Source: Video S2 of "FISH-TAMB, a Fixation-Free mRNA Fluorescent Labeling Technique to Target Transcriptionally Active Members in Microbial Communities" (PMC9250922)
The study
The authors develop a method for labelling mRNA in unfixed bacteria and archaea. A cell-penetrating peptide (nine arginines) carries a molecular beacon into cells; its Cy5 dye is quenched until the beacon binds its target mRNA.

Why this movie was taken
It tests the method for live imaging of an uncultured mixed community: an enrichment containing anaerobic methanotrophic archaea (ANME), from deep continental borehole fluid supplied with 13C-methane and sulfate for 50 days. Cells were mixed with 1 µM probe against mcrA (a methane-metabolism gene) without oxygen, 15 min at 37 °C, then imaged by spinning-disk confocal with hardware autofocus. Single panel: brightfield (grey) with Cy5 (red, beacon signal). One image per minute; the full recording lasted 14.5 h, playback 10 frames per second. No clock is printed, and the span of this clip is unsure (240 frames). Scale bar 5 µm. Individual cells are not identified in the frames.

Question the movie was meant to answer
What can be seen of probe signal and cells in the living enrichment over time, and does either change?

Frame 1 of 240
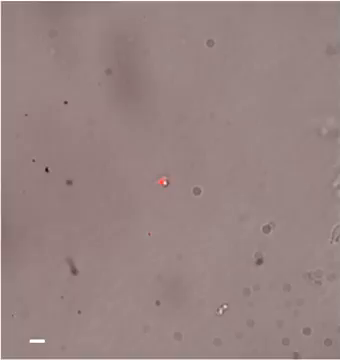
The living enrichment holds anaerobic methanotrophic archaea among other microbes. From work on related communities, these archaea run methanogenesis in reverse: methyl-coenzyme M reductase, whose alpha subunit is encoded by mcrA, activates methane, and the electrons released usually pass to partner bacteria that reduce sulfate. A cell living this way must keep its enzyme supplied, so mcrA transcript is expected at least from time to time, though a slow-growing cell need not make it continuously. The nonaarginine peptide carries a hairpin beacon across the envelope, and pairing with mcrA mRNA opens the hairpin, separating Cy5 from its quencher. Cy5 should therefore report transcript present in an intact cell, and the movie asks whether that signal and its bearer persist or change.

At the start, probe signal is rare. One refractile body or small cluster, about 3 µm across, carries strong Cy5 concentrated on one side, and a much smaller particle nearby has a faint trace. The many rounded bodies of 2–3 µm, including the closest neighbour, show none; they may be cells without detectable mcrA message, cells the probe did not enter, or non-living particles. The one-sided signal could mark a single active cell attached to a larger body, but channel offset, beacon stuck to a surface or beacon cut by nucleases could look similar. One frame cannot show growth or activity.

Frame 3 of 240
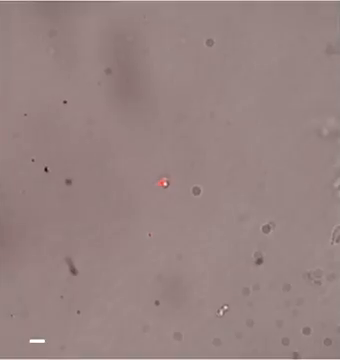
The Cy5-positive body keeps its probe signal, still strong on one side, and gives no sign of growth, division or self-propulsion. The signal moves with the body, so the beacon is held in or on it, though this does not separate mRNA-bound beacon from adsorbed or degraded probe. Slight mottling of the signal is too small to read as a change in mcrA transcript.

The body, the faintly labelled particle and the refractile, unlabelled cluster all shift the same way, the first two by roughly 0.5 µm, relative to the dark discs and specks. Swimming cells or Brownian motion would scatter them independently, so stage drift or shared flow is more likely.

This revises my first note: the dark discs, including the closest neighbour, hold their positions relative to the image field, so many may be dust in the optics or material on another surface. Their lack of Cy5 is therefore weak evidence about mcrA-silent cells.

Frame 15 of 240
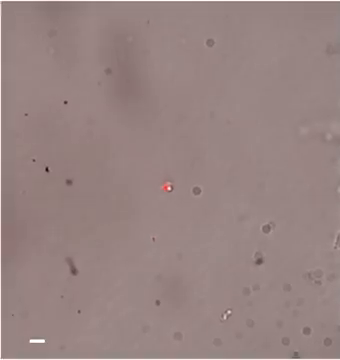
The Cy5-positive body keeps its probe signal while apparently staying fixed to its surface; neither growth nor division is visible. It has shifted about 2 µm, but the faintly labelled particle and the refractile cluster have shifted in step with it, steadily and in the same direction, so their spacing is unchanged. The dark discs again stay behind.

The labelled side has not turned either. If one frame is one minute, about 12 min have passed, and a loose 3 µm body in water would be expected to lose its orientation within roughly a minute. Attachment to the chamber, with the stage drifting, therefore explains this better than the flow I left open earlier. The constant side fits a labelled cell fixed to a larger body, but equally a channel offset.

The small particle is losing its Cy5: the trace has fallen to about half its starting strength while the particle itself has become darker and looks more elongated. Both changes fit a small focus shift, though bleaching or loss of loosely held probe could contribute, so it is not evidence of falling mcrA message. Persistent Cy5 on the larger body shows retained fluorophore, not continuing transcription.

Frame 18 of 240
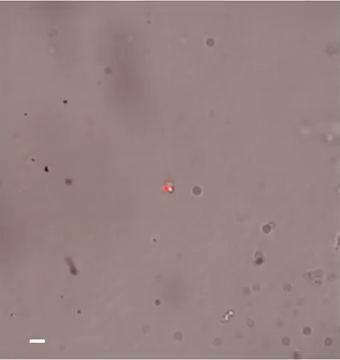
The Cy5-positive body still holds its probe signal on the same side, with no visible growth, division or motility. It has moved only about 0.5 µm relative to the dark discs, and the faintly labelled particle and refractile cluster keep pace in the same direction, so continued drift of a shared surface still explains the motion.

The faint particle, elongated before, is compact again, so its earlier shape was not growth. The refractile cluster also breaks up differently into bright spots, which fits a small focus change affecting both, although rocking of a loosely tethered cell remains possible for the particle.

Three frames, probably about three minutes, are too short to expect growth in slow methane-oxidising consortia, which in other enrichments double over weeks to months. The stillness therefore says little about viability, and the steady Cy5 says nothing new about mcrA transcription.

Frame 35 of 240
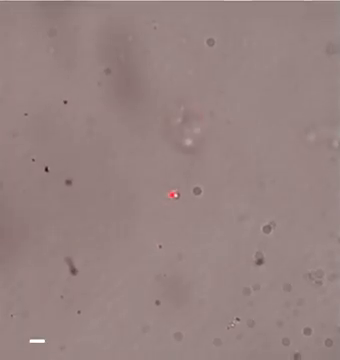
A multi-part body, probably a loose cell aggregate or floc, has been carried in and has lodged near the Cy5-positive body. It is absent through frame 27, is caught in transit at frame 28 as a blurred form to one side, and by frame 29 sits about 23 µm further on at its full apparent width of roughly 12 µm, with several bright spots inside. The labelled body and discs did not move in that step, so loose material travelled past them and stopped, as settling or flow would produce, rather than growing in place. Since then it has drifted with the Cy5-positive body, which suggests that it rests on or near the same surface. It is out of focus, so its size and cell content are uncertain. A faint Cy5 haze appears with it, so the haze belongs to the aggregate; it could be labelled cells outside the focal plane, bound probe or autofluorescence, and does not establish mcrA transcription.

The Cy5-positive body still carries strong signal on the same side and shows no growth or division. Its signal looks more compact while the refractile cluster has lost brightness, so focus change explains this better than altered transcript. Both, with the faint particle, continue the shared drift, nearly 3 µm further.

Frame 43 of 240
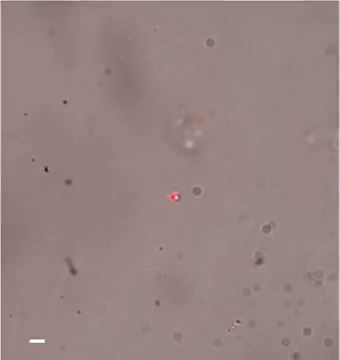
The new aggregate now behaves as something lodged rather than passing through: its internal bright spots keep their arrangement while it shifts about 0.7 µm, in step with the Cy5-positive body, the faint particle and the refractile cluster. That strengthens the case for attachment to, or close contact with, the same surface. The shared drift has slowed to about 60% of its earlier rate per frame, as a stage settling thermally might do; swimming cells would not be expected to slow together.

The diffuse Cy5 haze is strongest on the side of the aggregate away from the labelled body. It has held nearly constant over these frames, so nothing suggests rising mcrA transcript. Out-of-focus labelled cells, probe trapped in extracellular material or autofluorescence remain possible sources.

The Cy5-positive body keeps strong, one-sided signal with no growth or division. It therefore shows no loss of fluorophore large enough to detect, by bleaching or leakage, over this interval, but no new sign of transcription.

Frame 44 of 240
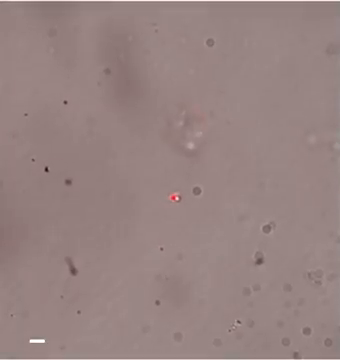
The living enrichment shows no biological change over this single frame, probably one minute. The Cy5-positive body keeps strong probe signal on the same side without dividing or turning. The centre of its signal looks slightly darker and the rim brighter, but this is no larger than earlier frame-to-frame mottling, so it does not indicate a loss of mcrA transcript or release of the beacon. The aggregate retains its arrangement of bright spots and its faint, patchy Cy5 haze.

The labelled body and the aggregate again move together past the stationary dark discs, the body by roughly 0.3 µm. That is more than the recent average of about 0.1 µm per frame, but image position jitters by about 0.1 µm between frames, so one step does not overturn the slowing seen before. Shared movement still argues against swimming, but says nothing about whether these attached cells are metabolically active.

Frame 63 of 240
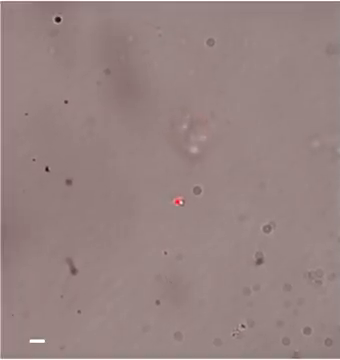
The Cy5-positive body keeps its beacon signal without visible growth, division or turning. The signal's centre, slightly darker at frame 44, is bright again, so that dip was fluctuation rather than lost mcrA transcript. The retained signal fits beacon held on mRNA, but also adsorbed or cleaved probe.

A second arrival has joined the field: a dense, dark body about 2 µm across, absent at frame 52 and sharply in place at frame 53. It appeared roughly 5 µm inside the edge of the field while the shared drift covered a fraction of a micrometre, so it probably settled or was carried in by flow. It then moves in the same direction as the attached bodies and may have lodged there. It has no detectable Cy5, and could be an unlabelled cell or a mineral grain.

The Cy5-positive body, aggregate and faint particle shift together by about 2 µm, roughly 0.1 µm per frame, so the slower drift continues. The aggregate's bright spots keep their arrangement, and its patchy haze shows no sustained increase.

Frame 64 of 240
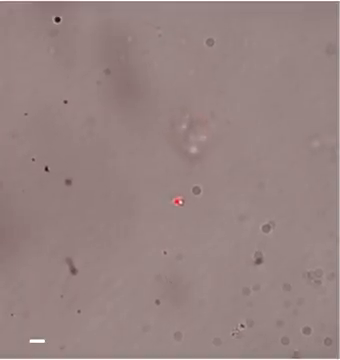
The living enrichment shows no resolvable biological change over this single frame, probably one minute. The Cy5-positive body keeps strong probe signal on the same side of its refractile part, with no growth, division or turning. The slight difference in how that part and the surrounding signal look is within earlier frame-to-frame variation, so it reports no change in mcrA transcript. The aggregate keeps its arrangement of bright spots and its faint, patchy Cy5 haze, and the dense second arrival stays in place beside its surroundings.

The labelled body shifts by about 0.2 µm, but this time its neighbouring dark disc and the image border shift with it, so the whole picture moved rather than the cells. Unlike the earlier shared drift past the discs, this step adds no evidence about attachment. Retained Cy5 still cannot separate mRNA-bound beacon from adsorbed or cleaved probe.

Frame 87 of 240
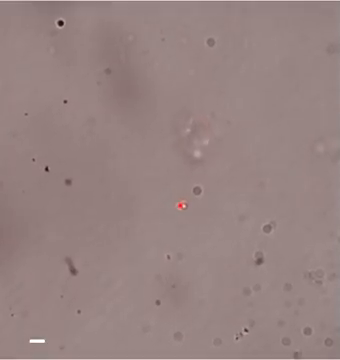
The Cy5-positive body still holds its probe signal on the same side, without dividing, turning or visibly enlarging. If frames are one minute apart, the label has now lasted nearly an hour and a half. That is long against the roughly five-minute median mRNA half-life in Sulfolobus (PMC1794556), but not against the methanogen Methanosarcina acetivorans, whose transcripts average about 1 h on methanol and over 2.5 h on acetate (PMC5112694). An intact beacon freed from degraded transcript should fold and quench again. Persistence to this point could therefore reflect mcrA message made before imaging and decaying slowly, renewed transcription, or probe that stays bright without its target because it is cleaved or adsorbed. The movie cannot choose among these, and the bright display could hide a modest decline.

The dense second arrival has moved about 1.5 µm past the discs, matching the labelled body, aggregate and faint particle, which supports its having lodged. A group of small dark specks moves with them, so not all specks are stationary, as I first implied. The aggregate's softer lowest spot suggests slight focus change, not remodelling.

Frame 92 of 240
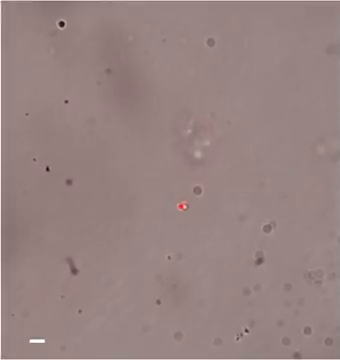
The living enrichment shows no resolvable biological change over these five frames, probably about five minutes. The Cy5-positive body keeps strong probe signal on the same side of its refractile part and does not divide, turn or enlarge. Its signal spreads a little differently around that part, but no more than in earlier flicker, so this reports neither new mcrA transcript nor loss of beacon.

The small particle's early Cy5 trace is no longer distinguishable from the tint of unlabelled specks, so it cannot be read as transcription switching on or off. The aggregate's haze looks about a third weaker from frame 90, while its bright spots keep their arrangement. The haze is so near the detection limit that a small change in image encoding or focus could do this.

The labelled body moves about 0.3 µm past its neighbouring disc, and the dense second arrival shifts similarly, which fits continued slow drift of attached material. A small sideways shift near the image border is an image offset, not cell movement.

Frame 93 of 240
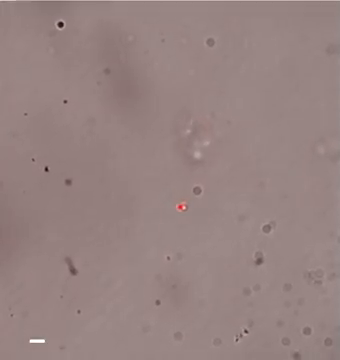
The living enrichment shows no resolvable biological change over this single frame, probably one minute. The Cy5-positive body keeps strong probe signal on the same side of its refractile part, without dividing, turning or enlarging. The signal looks slightly broader and its rim is redistributed, but this is within earlier flicker and gives no evidence that mcrA transcript or bound beacon has changed.

The body shifts about 0.2 µm past its neighbouring disc, while the dense second arrival makes a similar small move in the same direction, so attached material is still drifting together rather than swimming. The aggregate keeps its arrangement of bright spots, and its haze partly regains strength in this frame, so the weakening just before is not yet a settled trend. No newly labelled cell appears anywhere in the field.

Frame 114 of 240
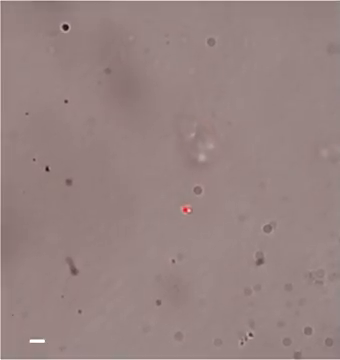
The Cy5-positive body still holds its probe signal on the same side of its refractile part, without dividing, turning or visibly enlarging. At one frame per minute the label has lasted nearly two hours. Its core looks rounder, more compact and slightly dimmer on average than in the first hour. The loss is under about a tenth, and the refractile part has changed too, so slow focus drift could explain it and no change in mcrA transcript follows.

The aggregate's haze has settled at about 60% of its earlier strength, so the weakening that began near frame 90 lasts beyond flicker. Bleaching, probe loss or focus drift could each produce it.

The body, aggregate, dense second arrival, small particle and clustered specks all move about 1.7 µm past the disc in the same direction, roughly 0.08 µm per frame, so attached material is still drifting together. Two tiny unlabelled specks about 2 µm apart drift with them. Both were already visible around frame 40, and the fainter one has only regained contrast, so this is neither a new arrival nor a division.

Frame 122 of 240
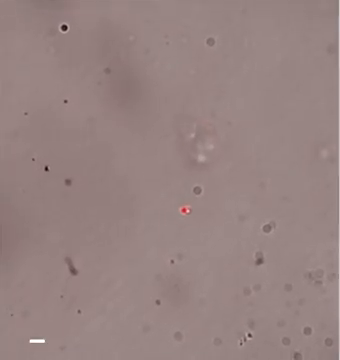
The living enrichment shows no resolvable biological change over these eight frames, probably eight minutes. The Cy5-positive body keeps its probe signal on the same side of its refractile part, without dividing, turning or enlarging. Its core is slightly dimmer, extending a slow downward trend rather than a one-frame flicker. The refractile part has also lost brightness since the start, so focus drift could contribute, and the dimming is not yet evidence of beacon or mcrA transcript loss.

No other body has become clearly and lastingly Cy5-positive so far. Either uptake and target binding were largely complete before imaging, or few other cells in view are accessible to the probe and contain enough transcript. If free beacon remained in the medium, which the movie cannot show, it could also replace bleached probe and help keep the label bright.

The labelled body moves about 0.2–0.3 µm past its neighbouring disc, more slowly per frame than before; the dense second arrival shifts similarly, so attached material is still drifting together. The aggregate keeps its bright spots and a weaker, patchy haze.

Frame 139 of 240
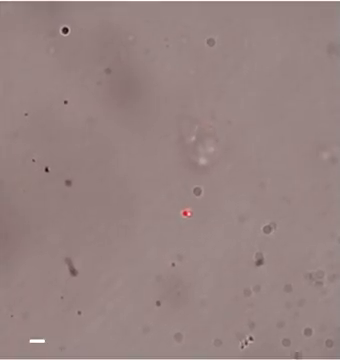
The living enrichment shows no resolvable biological change over these 17 frames, probably about 17 minutes. The Cy5-positive body keeps strong probe signal on the same side of its refractile part, without dividing, turning or enlarging. Its core looks a little darker and more compact, but this is within earlier flicker and gives no reading of mcrA transcript.

The labelled body, aggregate, dense second arrival and clustered specks move together by about 0.6–0.8 µm past the neighbouring disc. That is roughly 0.04 µm per frame, so the slower pace seen just before has lasted. The Cy5 core stays about 1 µm from the bright refractile spot whether drift is fast or slow, so movement between sequential exposures is unlikely to have caused the one-sided label. A labelled cell joined to an unlabelled neighbour or particle, beacon confined to part of one body, or a fixed optical offset between channels all remain possible.

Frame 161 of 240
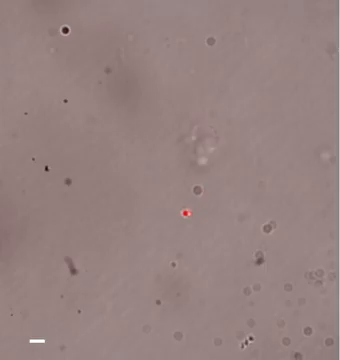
The Cy5-positive body still holds its probe signal on the same side of its refractile part, without dividing, turning or enlarging. Its core is more vivid in this one frame, but averaged over recent frames the displayed signal there is about 15% below its level in the first hour, so the slow dimming has not reversed. At roughly 2 h 40 min, if frames are one minute apart, bleaching, loss of beacon, falling mcrA transcript and focus drift all remain possible. The Cy5 summed over the whole body has not yet dropped below that earlier level, which fits some of the light spreading out of focus.

Shared drift has almost stopped: the labelled body moves only about 0.4 µm past its neighbouring disc in 22 frames, and the aggregate and clustered specks move similarly. With so little drift to mask it, self-propulsion or loose tethering of the labelled body should be easier to see, yet none appears, which supports firm attachment but says nothing about metabolism.

The aggregate's haze fades further over the interval and drops abruptly in the latest frame, just as fine dark detail inside it sharpens. A focus or compression change is likelier than cells dispersing.

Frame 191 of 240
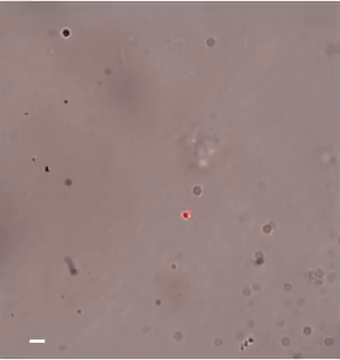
The Cy5-positive body keeps probe signal on the same side of its refractile part, without dividing, turning or enlarging, so the label has now lasted about 3 h 10 min if frames are one minute apart. Its core, however, continues to dim gradually and now shows about 30% less displayed Cy5 than in the first hour. Over this interval the bright refractile spot and its shadow have stopped changing, so a focus shift explains the latest dimming less readily than before. Bleaching, beacon loss and falling mcrA transcript all become more plausible, and the movie cannot separate them. The total signal has changed less than the core, so spread of the light out of focus may still contribute.

The labelled body, aggregate and dense second arrival move together by only about 0.5–0.7 µm past the neighbouring discs, so attached material is still barely drifting. The aggregate keeps its bright spots in the same arrangement after another 30 frames, which supports the earlier view that its weakened outline was not cells dispersing. Its Cy5 haze has stayed low, however, with only a trace left. No other body has become clearly Cy5-positive.

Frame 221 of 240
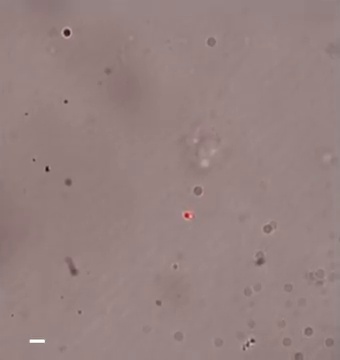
The Cy5-positive body still keeps its probe signal on the same side of its refractile part, now about 3 h 40 min into imaging if frames are one minute apart, and it has not divided, turned or enlarged. Its dimming continues: the core shows roughly a third less displayed Cy5 than in the first hour, and the signal summed over the whole body has begun to fall as well. Light merely spreading out of focus would lower the core more than the total, so a real decline is now more plausible, through bleaching, loss of beacon or falling mcrA transcript. It remains unproven, because the small particle nearby has a tighter dark centre with a paler edge, and a focus shift large enough to lose Cy5 from the confocal section could also lower both.

The body moves only about 0.2–0.3 µm past its neighbouring disc, and the aggregate and clustered specks move by a few tenths of a micrometre too, so attachment still holds. The aggregate keeps its bright spots and only a trace of haze, and no other body has become clearly Cy5-positive.

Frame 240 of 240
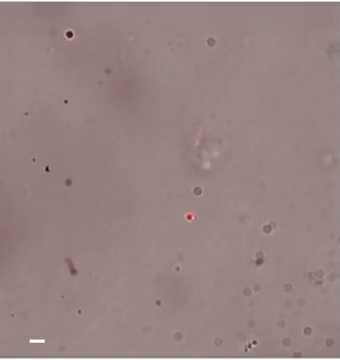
The Cy5-positive body ends the clip with probe signal on the same side and no visible growth, division, turning or swimming, but with its weakest signal so far. Its core shows about 40% less displayed Cy5 than in the first hour, and the total over the body is about a quarter lower, mostly through paling of the rim. The core looks a little more vivid in the last frames, within ordinary flicker. The brightfield look of the refractile part is steady, so gradual bleaching or loss of beacon is plausible, and falling mcrA transcript is possible; an axial shift of the Cy5 focus cannot be excluded.

Shared drift has picked up again: the labelled body, aggregate, dense second arrival and small particle all move about 1–1.2 µm past the neighbouring disc without rearranging, as attached material would.

Label has thus persisted, while fading, for about 4 h, or longer if the clip samples the full 14.5 h recording. No other body became clearly and lastingly Cy5-positive. Attributing the signal to mcrA message, or its decline to message decay, would need a non-target beacon, a bleaching control and a transcription inhibitor for comparison.

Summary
In related communities, ANME archaea oxidise methane through methyl-coenzyme M reductase and usually pass the electrons to sulfate-reducing partners. The nonaarginine peptide is meant to carry a quenched beacon into living cells, where pairing with mcrA mRNA separates Cy5 from its quencher.

One body about 3 µm across carries one-sided Cy5 from frame 1 to frame 240, about 4 h if frames are one minute apart. It never visibly grows, divides, turns or swims, but its Cy5 core dims gradually, by about 40% in displayed strength from the first hour to the end. A small particle nearby loses most of its faint trace within about 30 frames. A loose aggregate about 12 µm wide is caught in transit at frame 28 and lodges by frame 29, bringing a faint Cy5 haze that later fades. A dense unlabelled body arrives between frames 52 and 53.

Labelled and unlabelled material drifts together by about 15 µm, covering some 6 µm by frame 43 but only about 2 µm after frame 139. The drift slows gradually, nearly stops around frame 200 and picks up at the end, as attached material on a settling stage might do. The refractile cluster and the later dark clustered specks are the same objects, so focus also changed early.

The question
Partly. Retained signal is clear: frames 1, 43, 87, 139 and 240 show Cy5 on the same body and the same side. No other body becomes clearly and lastingly positive. The signal does change: the labelled core weakens slowly from the second hour, without lasting recovery, and its total is about a quarter lower at the end. After about frame 161 the brightfield look of the body is steady while Cy5 keeps falling, so brightfield focus alone is a poor explanation. Bleaching, beacon loss, falling transcript or an axial shift in Cy5 focus remain possible, and display clipping and compression make the percentages approximate. Cells change through arrivals (frames 28–29 and 53) and shared drift, not through growth, division or swimming. The movie does not show whether the label reports mcrA mRNA, whether transcription continues, whether the labelled body is an ANME cell, or what happened across the full 14.5 h.

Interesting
1. The Cy5 core stays about 1 µm to one side of the bright refractile spot. This could be a labelled cell beside an unlabelled partner or mineral, or a lens effect or channel offset. Confidence is high in the geometry and low in its meaning. Multicolour beads, focal stacks and later FISH for ANME and sulfate reducers would test it.

2. The label lasts for hours yet fades. Its persistence exceeds the roughly five-minute median mRNA half-life in Sulfolobus (PMC1794556), but average half-lives in the methanogen Methanosarcina acetivorans are about 1–2.7 h depending on substrate (PMC5112694), so persistence does not by itself require new transcription. Slowly decaying or renewed transcript, bleaching, replacement by free beacon, and cleaved or adsorbed probe could all contribute. Confidence is high that label persists and moderate that it declines, low for any cause. Compare a non-target beacon, a nuclease-resistant beacon, killed cells, a lower exposure rate and a transcription inhibitor effective in archaea, and wash out free probe.

3. The aggregate keeps its internal bright spots in roughly the same arrangement after lodging, while its Cy5 haze falls by about 70%, partly in steps near frames 90 and 161. Extracellular material may hold cells together and trap cationic peptide–probe complexes, but labelled cells out of focus or autofluorescence are possible, and bleaching, focus or image encoding could lower the haze. Confidence is moderate for cohesion, low for the source of the haze. Matrix and DNA stains, probe-free controls and focal stacks would help.

